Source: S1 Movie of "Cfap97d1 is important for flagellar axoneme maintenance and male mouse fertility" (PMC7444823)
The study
The authors study Cfap97d1, a previously uncharacterized gene of the cilia and flagellum associated 97 family, using two independently made knockout mouse lines. They examine fertility, sperm motility and the structure of the sperm flagellum.

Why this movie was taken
It belongs to the detailed analysis of the flagellar beat. It shows one tethered sperm cell from the cauda epididymis of a heterozygous male (Cfap97d1 KOMPwt/-), the littermate control genotype; a companion movie shows a homozygous knockout cell. Sperm were recorded after incubation in HTF medium with bovine serum albumin (capacitating conditions). Single panel, greyscale, with the cell bright on a dark background; no fluorescent marker is described and the contrast method is not stated. Recorded with a high-speed camera at 200 frames per second (5 ms per frame; 400 frames, about 2 s if no frames were dropped) and shown in slow motion. Scale bar 50 µm.

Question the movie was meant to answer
What does the flagellar beat of a control sperm cell look like, in waveform, bending to each side, amplitude and frequency?

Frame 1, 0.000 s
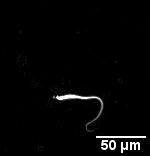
This is a single mouse sperm, whose flagellum is both engine and propeller. Its axoneme is a 9+2 array of microtubules; dynein arms hydrolyse ATP to slide neighbouring doublets, and basal anchoring and interdoublet links turn that sliding into bending. Alternating dynein activity on opposite sides of the axoneme bends the tail one way and then the other (PMC6249098), and the bends normally travel toward the tip. Mitochondria wrap the midpiece, while the principal piece carries a fibrous sheath and glycolytic enzymes. In capacitating medium, bicarbonate-driven cAMP/PKA signalling and calcium entry through CatSper can shift the beat toward deeper, asymmetric bends. With the cell tethered, probably by its head, the beat can be measured without swimming. This heterozygote, with one intact Cfap97d1 copy, sets the reference for waveform, bending to each side, amplitude and frequency.

The flagellum is caught here holding two opposed bends: the midpiece, the thick bright part beside the faint head, lies nearly straight, the principal piece turns through a deep bend, and the thin distal tail curls back the opposite way. That S-shape fits sliding that differs along the tail, probably successive bends of a travelling wave, but one frame cannot show propagation, frequency or hyperactivation.

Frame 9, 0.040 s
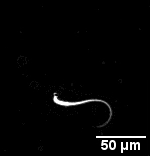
The flagellum is passing bends toward its tip while starting a new one at its base, which supports the earlier guess of a travelling wave. The reverse curl at the distal end shrinks and is gone or nearly gone within about 20 ms. The deep principal-piece bend opens into a broader arc and shifts distally until it includes the tip. Meanwhile the midpiece bends opposite to that arc, in the same sense as the curl that left, so the tail holds roughly one wavelength.

This base bend starts sharply at the neck by about 15 ms and then dwells: until about 35 ms it deepens in place while the rest of the tail hardly moves. Dynein activity has probably switched to the opposing doublets near the base and keeps sliding them there before the bend is released. The head swings as the midpiece bends but stays in place, consistent with a head tether taking up the reaction to the beat.

The starting shape has not returned after 40 ms, so this beat is probably slower than 25 Hz. Neither side can yet be called dominant.

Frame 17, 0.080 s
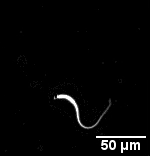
The flagellum completes a switch at its base: the bend that was building in the midpiece leaves for the principal piece, and a bend of the opposite sense replaces it. The midpiece passes through nearly straight at about 60 ms, then curves the other way and deepens through 80 ms. Meanwhile the older distal hook tightens toward the tip and almost disappears, its last stretch opening quickly after 75 ms. Each bend therefore runs base to tip, the middle one covering roughly 30-40 µm in 40 ms, a little under 1 mm/s.

The active dynein set has probably alternated again across the axoneme. Both senses of bend now have formed at the base and grown deep, so this control cell can bend its midpiece to either side. Whether they are equal needs full cycles.

The head pivots as the midpiece reverses, fitting the tether. The starting shape is still not restored after 80 ms, lowering the likely rate to around 10 Hz.

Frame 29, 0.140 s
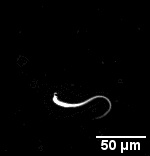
The flagellum closes its first visible beat cycle. Its present shape, with the midpiece curved one way and the distal tail hooked the other, is close to the configuration described at 40 ms, so one beat takes about 100 ms and the rate is near 10 Hz, supporting the earlier estimate.

The bend that filled the midpiece at 80 ms has travelled into the distal principal piece, roughly 50 µm in 60 ms (about 0.9 mm/s). It is tight at 100 ms (radius near 7 µm), opens to about 12 µm by 120 ms and tightens again to about 9 µm by 140 ms. The older bend ahead of it tightened and then unrolled at the tip between about 100 and 120 ms. The thin tail end rippled as it swept across, probably because its tapering, weaker end is dragged by the fluid.

A replacement bend starts close to the neck at about 100-110 ms, slows there while it deepens, then spreads along the midpiece after about 130 ms, fitting another switch of the active doublets. The head turns sharply as the neck bends, but stays in place. Both bend directions clearly propagate in this heterozygote; equal amplitude remains untested.

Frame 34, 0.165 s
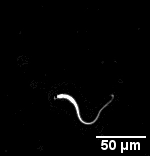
The flagellum repeats the basal switch described around 60-80 ms, now into its second beat. The sharp bend at the neck relaxes first, the midpiece is nearly straight by about 150 ms, and an opposite bend then appears in the front of the midpiece and is deep by 165 ms. The matching midpiece reversal came about 90 ms earlier, so the rate is nearer 11 Hz. Successive frames here advance the tail in steps that differ two- to threefold, so some frames may be missing and the true rate may be lower.

The bend displaced from the midpiece travels some 25 µm into the principal piece in 25 ms, about 1 mm/s, and tightens as it goes. In mouse sperm the outer dense fibres taper along the tail, so lower stiffness distally probably lets similar dynein force produce sharper curvature.

The older distal bend tightens until about 155 ms, then collapses within roughly 5-10 ms, leaving a small hook at the tip. Some of that end may have turned out of focus, so its final bend is uncertain.

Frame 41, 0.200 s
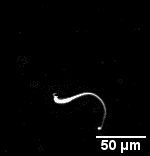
The flagellum makes the other basal switch of its second beat. From 170 to 180 ms the midpiece straightens from the neck outward, and by 190 ms a bend of the opposite sense sits sharply at the neck, with the head turning in place. The comparable neck bend appeared at 100-110 ms, so the period is about 80-90 ms (11-12 Hz).

The displaced midpiece bend runs roughly 30 µm into the principal piece in 35 ms, about 0.9 mm/s. Opposite bends lie about 35 µm apart, implying a wavelength near 70 µm and, at that speed, a similar frequency. Ahead of it, the older bend tightens into a hook by 190 ms and runs off the tip by 200 ms; the bright spot there may be the tail end turned toward the viewer.

For a second time, this sense starts sharply at the neck while the other fills the midpiece more broadly. Dynein force or basal resistance may therefore differ between sides, although the tether could contribute.

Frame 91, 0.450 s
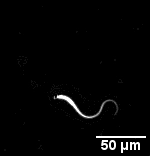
The flagellum keeps cycling through the same waveform, but its rate appears to vary from beat to beat. The sharp neck bend of 200 ms recurs at 325 ms, with the principal piece in nearly the same arc, and the 240 ms pose recurs at 365 ms, so one beat takes about 125 ms (8 Hz). The next is faster: by 450 ms the tail has gone slightly past its 365 ms pose, giving roughly 80-85 ms (about 12 Hz). The earlier 11-12 Hz is therefore not a steady rate; the interval averages near 10 Hz. Dynein switching probably varies in timing while the bending pattern is preserved, although uneven frame timing could contribute.

Bends of both senses still reach the distal tail and hook tightly there. The sharp neck bend returns in the same sense, while the opposite bend at 285 ms spreads broadly along the midpiece, strengthening the case for a modest basal asymmetry. The tether stays a possible cause. No lasting shift toward a deeper, hyperactivated beat is evident.

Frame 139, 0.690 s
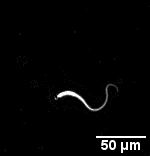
The flagellum slips one short beat in among longer ones, probably because its base switches sides early. From 450 to 490 ms the principal-piece bend runs about 26 µm toward the tip (roughly 0.65 mm/s). Behind it, a shallow bend toward the sharp-starting side fills the midpiece by about 485 ms and the opposite bend replaces it by 510 ms. Both then run distally at about 1-1.5 mm/s. This beat takes only about 50 ms (near 20 Hz), and like-sided bends lie 50-57 µm apart instead of about 70 µm.

The next beat is slow, about 115 ms (9 Hz). The sharp neck bend builds from about 530 ms and barely advances from 560 to 585 ms, while the distal tail opens into a broad arc. Once released, it is followed by a beat of about 65-70 ms (15 Hz), and the opposite bend is deep again at 690 ms.

The midpiece turns only about 20° toward the sharp-starting side in the 50 ms beat, about 40° in the 65-70 ms beat and about 80° in the slow one, whereas the opposite side turns 55-75° each time. The length of each beat therefore goes with how long dyneins act on the sharp-starting side, though dynein itself is not seen. In the slow beat both sides reach similar total angles, so the asymmetry lies mainly in where bending starts. Uneven frame timing leaves the exact rates uncertain.

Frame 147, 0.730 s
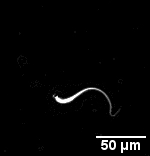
The flagellum switches at its base without delay and rebuilds its deep, sharp neck bend. The midpiece loses its broad bend from the neck outward and is nearly straight there by 705-710 ms. By 715 ms the opposite bend appears next to the neck, and it is deep by 730 ms as the head turns in place. This sharp-starting side was last deep at about 580 ms and bent only moderately at 655 ms, so two beats took about 155 ms (near 13 Hz), with the deep neck bend skipped once.

The displaced midpiece bend and the opposite bend ahead of it each travel roughly 30-35 µm along the tail in 40 ms (0.75-0.9 mm/s), so both senses are transported at similar speed. The leading bend narrows from a radius near 11 µm to about 5 µm or less as it enters the thinner tail, again fitting lower distal stiffness. The hook before it unrolls within about 15 ms, probably because little active length remains beyond it and fluid drag helps straighten the end.

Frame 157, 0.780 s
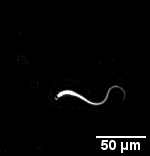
The flagellum holds its basal bend briefly, then switches sides and sends it on. From 730 to 745 ms the sharp neck bend and the principal-piece bend ahead of it barely move, yet the hook at the tip keeps unrolling, so the cell is not simply frozen by repeated frames. The tail slowed at the same stage at about 20-35, 315-340 and 560-585 ms, always with the sharp neck bend deep and the distal tail opening. A dwell on this side is therefore a regular part of the longer beats, and a real delay in dynein switching becomes more plausible.

By 755 ms the midpiece is flattening, and by 770 ms an opposite bend appears in its front part and deepens by 780 ms, less abruptly than the neck bend. The released bend runs about 34 µm in 35 ms (near 1 mm/s). The leading one travels more slowly, about 0.65 mm/s, and tightens to a radius near 8 µm. Bends are therefore probably not transported at one constant speed; they dwell, then run. This side of the midpiece was last deep at 690 ms, so the beat remains near 11 Hz.

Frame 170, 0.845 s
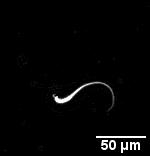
The flagellum completes the next basal switch, with no hold like that at 730-745 ms. As the midpiece bend moves into the principal piece, the midpiece straightens behind it by about 810 ms. The opposite bend appears at the neck by 825 ms and is deep by 845 ms, turning the head in place. This sharp-starting side last appeared at about 715 ms, giving roughly 110 ms per beat (9 Hz), which includes that brief hold.

Ahead of it, the older bend tightens from a radius near 10 µm to about 5 µm, becomes a small hook at the tip by 835 ms and is gone by 845 ms. The bend behind it does the reverse: sharp at its distal edge at 810 ms, it opens into an arc of radius near 16 µm, as around 40 and 570 ms. Distal taper therefore cannot by itself set curvature. Probably, losing the opposing tip bend frees the tail end to unbend, with fluid drag and elastic recoil contributing.

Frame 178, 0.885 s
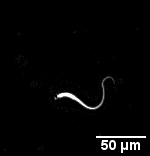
The flagellum again holds its sharp neck bend, then releases it abruptly. From 845 to 860 ms the neck bend barely moves while the tail end unrolls; by 865 ms the midpiece is opening, by 870 ms it is nearly straight near the neck, and an opposite bend fills its front by 880-885 ms. The hold at 730-745 ms came at the same stage, so the dwell may belong to this side. Probably sliding must build strain at the stiff base before active dynein disengages and the opposing set takes over, as some models propose. The start within 5 ms is so sudden that uneven frame timing may exaggerate it.

The released bend runs roughly 30 µm in 25 ms (about 1.2 mm/s), among the faster runs so far and fitting dwell-then-run transport. The bend ahead tightens from a radius near 16 µm to about 6 µm as the opposite bend follows it, supporting the idea that neighbouring bends help set distal curvature. The broad-starting side returns after about 105-110 ms, again 9-10 Hz.

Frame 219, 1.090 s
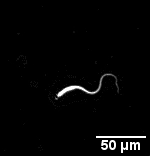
The flagellum shifts to shorter, shallower waves, most likely because its base now switches sides sooner while bends travel at much the same speed. Like-sided bends lie about 70 µm apart along the tail at 0.885 s but only about 40-45 µm by 1.055-1.090 s, and from 0.990 s extra bends fit on the tail. Beats of about 55-65 ms come first, then beats of 40-55 ms to the end of this interval (about 20 Hz), roughly twice the usual earlier rate. Every bend can be followed from the base to the tip, at about 0.9-1.2 mm/s, with no hold at the neck.

The loss is mainly on one side. The sharp-starting side, which turned the midpiece by 60-80° in the long beats, now manages about 30° at 0.910 s and only about 15° by 1.015-1.060 s. The broad-starting side still turns it by about 45-60°. Dynein on the sharp-starting side probably switches off before much bend has built up. That is unlike hyperactivation in mouse sperm, which brings high-amplitude, asymmetric bending and, in one recorded cell, a slow beat near 4 Hz (PMC4354980).

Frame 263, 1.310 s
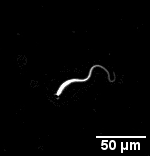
The flagellum keeps its shorter, roughly 45-50 µm waves, so the changed waveform is not a single aberrant beat. Bends still start at the base and steepen distally, the last one curling into a tight hook (radius about 3 µm) at 1.200 and 1.310 s.

The base switches irregularly but always quickly: two beats of about 65 ms are followed by two of only 40-50 ms, an average near 18 Hz. The almost unchanged pose at 1.235 and 1.275 s is one complete beat apart, not a hold. Bends run at about 0.75-1.0 mm/s in the proximal principal piece and slightly faster beyond it. Frames advance evenly here, so these rates are firmer than those of the earlier long beats.

The midpiece turns about 50-55° toward the broad-starting side but only 15-35° toward the other, with the larger values in the 65 ms beats. Dynein on the weaker side probably has less time to build bend at the stiff base, yet its bends deepen in the principal piece.

The whole cell also pivots steadily about its tether: neck and tail together turn by roughly 15-20° in this interval, toward the concave side of the sharp neck bend. Net torque from the asymmetric beat could drive this, but a shifting attachment could too.

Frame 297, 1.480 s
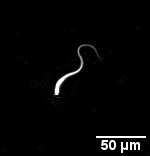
The flagellum keeps its short-wave beat, with like-sided bends 35-50 µm apart, so the basal drive switches frequently while the bends still run to the tip. The midpiece bend of 1.310 s can be followed into the distal tail by 1.395 s, about 60 µm in 85 ms (0.7 mm/s). It lingers near the middle of the tail until about 1.370 s, then runs on at about 1 mm/s, by which time a new like-sided bend has formed behind it. That beat takes about 70 ms (14 Hz).

The next is the quickest in the recording so far. Between about 1.395 and 1.430 s both bend senses form at the base and follow each other down the tail at about 1-1.4 mm/s, one whole beat in roughly 37-40 ms (about 25 Hz). An opposite hook therefore reappears at the tip although the proximal pose hardly changes. The beat after it takes about 65 ms again.

The weaker side bends the midpiece by about 30° in the two slower beats, and scarcely at all in the quickest one; the other side reaches about 45-60° throughout. Less time on the weaker side thus again goes with a faster beat, probably because its dyneins are switched off sooner. The cell meanwhile pivots by a further 20-25° about its tether.

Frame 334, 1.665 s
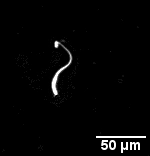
The flagellum leaves its short-wave beat and returns to the longer wave of the first second, so the faster mode was a reversible bout of roughly 0.6 s rather than a lasting change with capacitation. Poses nearly repeat from 1.480 to 1.540 s and from 1.510 to 1.570 s, giving about 60 ms per beat (16-17 Hz). The midpiece bend of 1.540 s then returns only by 1.665 s, about 125 ms later (8 Hz), and opposite bends lie about 35 µm apart at 1.605 s and 25 µm at 1.665 s, instead of 17-20 µm along the proximal tail at 1.540 s.

The change accompanies the weaker side regaining its sharp neck bend. This bend begins by 1.570 s and deepens by 1.605 s while the bend ahead moves only about 5 µm, then advances to fill the midpiece by 1.635 s. Dynein sliding probably persisted longer before the base switched, building more bend. This side's earlier shallowness is therefore better explained by brief activation than by fixed weakness. The bright tip at 1.665 s, where the tail's visible length drops by 25-30 µm, is probably the end folded or turned toward the viewer, leaving its bend uncertain. The cell keeps pivoting, by about 25° more.

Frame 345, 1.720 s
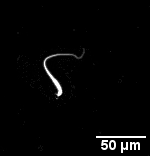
The flagellum confirms its return to the long-wave beat by rebuilding the sharp neck bend in the same sense. The midpiece straightens by about 1.685 s as its broad bend leaves; the opposite bend appears at the neck around 1.700 s and is sharp by 1.720 s. This side was last deep at 1.605 s, so the beat takes about 115 ms (8-9 Hz), and opposite bends lie roughly 35 µm apart.

The released bend runs about 20 µm in the first 20 ms (near 1 mm/s), then only about 5 µm in the next 35 ms as the neck bend builds. The bend ahead slows less and tightens to a hook of about 4 µm radius near the tip. The tail changes shape throughout, so this slowing is not just repeated frames. Base and distal tail can therefore progress at different rates, probably because dynein at the stiff base must accumulate sliding before the next bend can push off.

The bright tip of 1.665 s becomes a thin, dim end within 20 ms, supporting brief out-of-plane turning.

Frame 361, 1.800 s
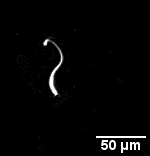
The flagellum again holds its sharp neck bend, then releases it. From 1.720 to 1.745 s neither the neck bend nor the principal-piece bend advances measurably while the tail end unhooks, so the cell is still moving. This is the same stage as the earlier holds, which makes prolonged dynein activity on this side before switching more likely. By 1.760 s the neck bend is moving, and by 1.775 s the base is nearly straight. An opposite bend starts there by 1.785 s and fills the midpiece by 1.800 s. The released bend covers roughly 35 µm in 55 ms (0.6-0.7 mm/s).

The bright tip returns at 1.800 s, about 135 ms after 1.665 s and with a similar midpiece bend, giving 7-8 Hz. The tail's visible length also drops by some 15-20 µm within 15 ms, strengthening the case that its end turns or folds out of plane. This turning probably belongs to a particular stage of the long-wave beat, so flat tracings would underestimate distal bending.

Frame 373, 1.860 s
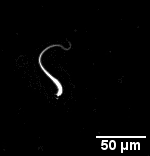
The flagellum completes another long-wave switch, rebuilding its sharp neck bend on the usual side. The midpiece straightens from the neck by about 1.830 s; the opposite bend starts around 1.840 s and is sharp by 1.860 s, with the head turning in place. The last such onset was near 1.700 s, so the beat takes about 140 ms (7 Hz).

The released bend runs about 15 µm in the first 20 ms (0.7-0.8 mm/s), then another 15 µm in 40 ms (near 0.4 mm/s), again slowing as the base prepares and builds its next bend. It tightens until about 1.840 s, then opens from a radius near 7 µm to about 15 µm while the bend ahead remains a hook of about 4 µm. Opening therefore does not require loss of the tip bend, as I suggested at 0.845 s; redistributed dynein sliding along the tail probably contributes.

At 1.810 s a faint strand runs back beside the bright tip, and the end unfolds by 1.830 s, favouring folding, probably partly out of plane.

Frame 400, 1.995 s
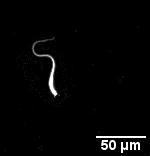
The flagellum ends the recording by slipping back toward its short-wave beat, so the 1.0-1.6 s bout, like the short beat near 0.5 s, was probably not a one-off. From 1.860 to 1.880 s the sharp neck bend holds while the tip unhooks, as in earlier holds. It then runs about 50 µm in 90 ms (0.6 mm/s), tightening to a radius near 4-5 µm distally. At 1.935 s the tail end again folds into a bright tip.

The base then switches sooner. A broad opposite bend fills the midpiece by 1.930 s, but by 1.970 s the usual sharp-starting side makes a shallower bend, and by 1.995 s the opposite side is back: about 65 ms per beat (15 Hz). Like-sided bends close from about 70 to 45-50 µm, while bend speed stays in its earlier range. This again suggests brief dynein activation on one side; one beat cannot show a lasting change.

Overall, this tethered control propagates deep bends of both senses, with asymmetric basal initiation. Its beats range from roughly 7 Hz, when the sharp neck bend is held, to 20-25 Hz in the shortest beats, when that bend is almost skipped.

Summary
This mouse sperm flagellum converts ATP-driven dynein sliding between axonemal doublets into bends that form near the neck and run to the tip, one side alternating with the other. No molecule is labelled, so dynein switching is inferred. The cell stays tethered, apparently by its head.

From 0 to about 0.9 s the tail beats mostly in long waves (about 70 µm), usually near 8-13 Hz, with sharp neck bends at 0.200 and 0.845 s and one 50 ms beat near 0.5 s. Bends mostly travel at roughly 0.5-1.5 mm/s, generally tightening distally. From about 0.95 to 1.55 s the waves shorten to 35-50 µm and the beat quickens to about 14-25 Hz, averaging near 18 Hz. The long wave returns at about 1.6 s at 7-9 Hz, and the last beat shortens again by 1.995 s. Bend speed stays in much the same range, so the base probably switches sides sooner during short waves. The whole cell also pivots by about 115° around its tether, hardly at all before 0.45 s and fastest from about 1.0 to 1.6 s.

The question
The movie largely answers this for one cell. This control starts deep bends of both senses at the base and propagates both to the tip (0-0.140 s, again at 0.690-0.885 s). One sense starts sharply at the neck (0.200, 0.845, 1.720 s), the other spreads broadly along the midpiece (0.690, 1.480 s). In the longest beats the midpiece turns about 65-85° to the sharp-starting side and 55-75° to the other; in short waves it turns about 15-35° and 45-60°. The middle of the tail sweeps about 38 µm from side to side early on, but only 18-19 µm in short waves. About 25 beats in 2 s average 12-13 Hz. Frames advance unevenly, most clearly before 0.2 s, so long-wave rates may be overestimated; the timing is most even at 1.1-1.3 s. Other tethered wild-type mouse sperm averaged about 7 Hz (PMC8159377). In the companion knockout movie the midpiece stays curved to one side almost throughout, which this control never does, but one cell of each genotype cannot define either population.

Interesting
The flagellum switches reversibly between long and short waves, mainly by changing one side of its beat. Over 24 beats, longer beats have deeper bends on the sharp-starting side (rank correlation about 0.9), while the other side changes much less. Dynein activity on that one side probably sets the beat's length. Confidence is good for the pattern, low for its molecular cause. Recording many cells with verified timestamps and simultaneous calcium imaging could test whether signalling drives it.

The base regularly holds its sharp neck bend while the tail end keeps unhooking (0.730-0.745, 0.845-0.860, 1.720-1.745 s). Dynein may need to build strain at the stiff base before switching. Confidence is moderate; recording faster, and changing ATP or viscosity, would test it.

The cell pivots toward the concave side of the sharp neck bend, yet not in the first 0.45 s, when those bends are deep, and fastest when they are shallow. Neck-bend depth alone therefore does not explain it. Tethered mouse sperm that do not roll can spin (PMC4354980), and in tethered human sperm the rotation follows a second harmonic of the beat more than mean curvature (PMC5680276). A loosening attachment could also have released the turn here. Comparing turning with beat harmonics across firmly and loosely held cells would separate these.

